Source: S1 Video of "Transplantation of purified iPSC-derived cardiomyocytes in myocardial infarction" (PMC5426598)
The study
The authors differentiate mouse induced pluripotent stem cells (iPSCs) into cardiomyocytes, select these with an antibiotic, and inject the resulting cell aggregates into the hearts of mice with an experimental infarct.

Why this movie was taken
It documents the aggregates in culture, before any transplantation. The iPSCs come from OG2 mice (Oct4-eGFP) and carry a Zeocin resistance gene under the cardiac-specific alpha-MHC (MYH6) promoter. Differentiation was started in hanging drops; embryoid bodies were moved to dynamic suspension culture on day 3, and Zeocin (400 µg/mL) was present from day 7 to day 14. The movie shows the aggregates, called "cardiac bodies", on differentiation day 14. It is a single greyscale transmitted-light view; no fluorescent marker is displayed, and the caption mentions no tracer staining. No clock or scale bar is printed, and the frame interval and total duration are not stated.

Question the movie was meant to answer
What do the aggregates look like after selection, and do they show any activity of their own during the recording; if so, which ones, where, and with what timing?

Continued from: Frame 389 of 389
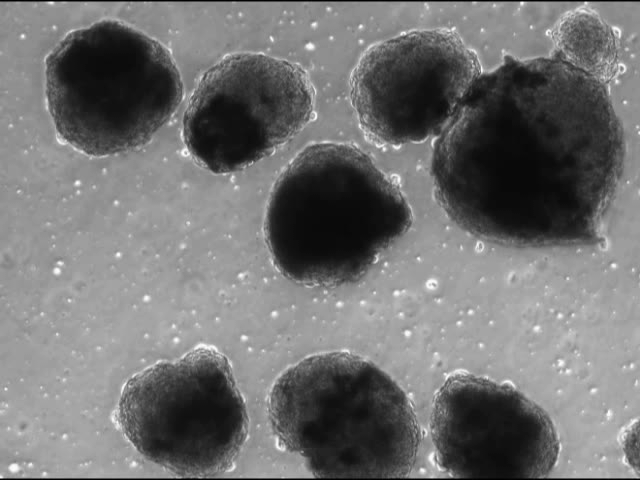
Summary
The cardiac bodies are compact aggregates in which Zeocin should have left mostly alpha-MHC-expressing cells. All of them contract spontaneously, so they contain working, probably electrically coupled cardiomyocytes. The largest makes the biggest movement: its upper margin is pulled inward, the flank facing the central body bulges and the pointed corner lifts, as calcium-driven shortening would produce in tissue of nearly constant volume. It beats 14 times, at about frames 7, 37, 59, 90, 113, 145, 168, 199, 223, 255, 275, 311, 334 and 365. Shortening takes one or two frames and most of relaxation about three (112–115, 275–278), presumably as calcium is cleared and the tissue recoils. The same resting outline returns through frame 389, without visible contracture. The other bodies beat with smaller movements. The central body does so every 10 or 11 frames throughout. The small attached body is carried along by the largest and also makes about ten weak movements that are probably its own.

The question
Answered, except for rates in real time. After selection the bodies are cohesive and mostly rounded, with translucent rims and opaque cores (frame 1), but transmitted light cannot show their purity. Every body is active, and each has its own timing. The body cut off at the field edge beats about every 7 frames. The central body, the farthest body and the row member near the edge beat about every 10 or 11, the last two with pauses of 17–18. One end of the row of three beats every 16–18, its middle body usually every 16–20 with two gaps of 26–27, the dense-lobed body every 18–27 and the abutting neighbour every 20–28. The largest alternates short intervals (20–24) with long ones (30–36). Without a clock, no rate per minute follows. There is no group-wide synchrony. A few nearly identical frames (about 151–157) could hide one small beat.

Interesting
1. The abutting neighbour and the largest body touch, yet beat 16 and 14 times and are often more than 10 frames apart (75 and 90, 299 and 311). From 145 to 275 their beats fall within five frames of each other, with either one first. Pairs of single cardiomyocytes are reported to synchronise within dozens of minutes of direct contact [PMC8313529], so gap-junction coupling here may be absent, recent or weak. I am confident there is no lasting one-to-one rhythm, not of the cause. Calcium imaging, pacing one body and connexin-43 staining would separate these.

2. The largest body's short and long intervals alternate almost without exception, while beat size hardly changes. Two competing pacemaker sites, exit block from a faster site, or an influence from its touching neighbours could explain this. I am confident of the pattern and have low confidence in any cause. Optical mapping of voltage, and recording the body after separation, would test it.

3. The largest body deforms the same way each beat, suggesting a fixed, uneven arrangement of contractile cells, possibly with stiffer tissue or matrix. I am confident of the repeated shape and moderately so of the explanation. Displacement mapping matched to sectioned, alpha-actinin- and collagen-stained tissue would test it.

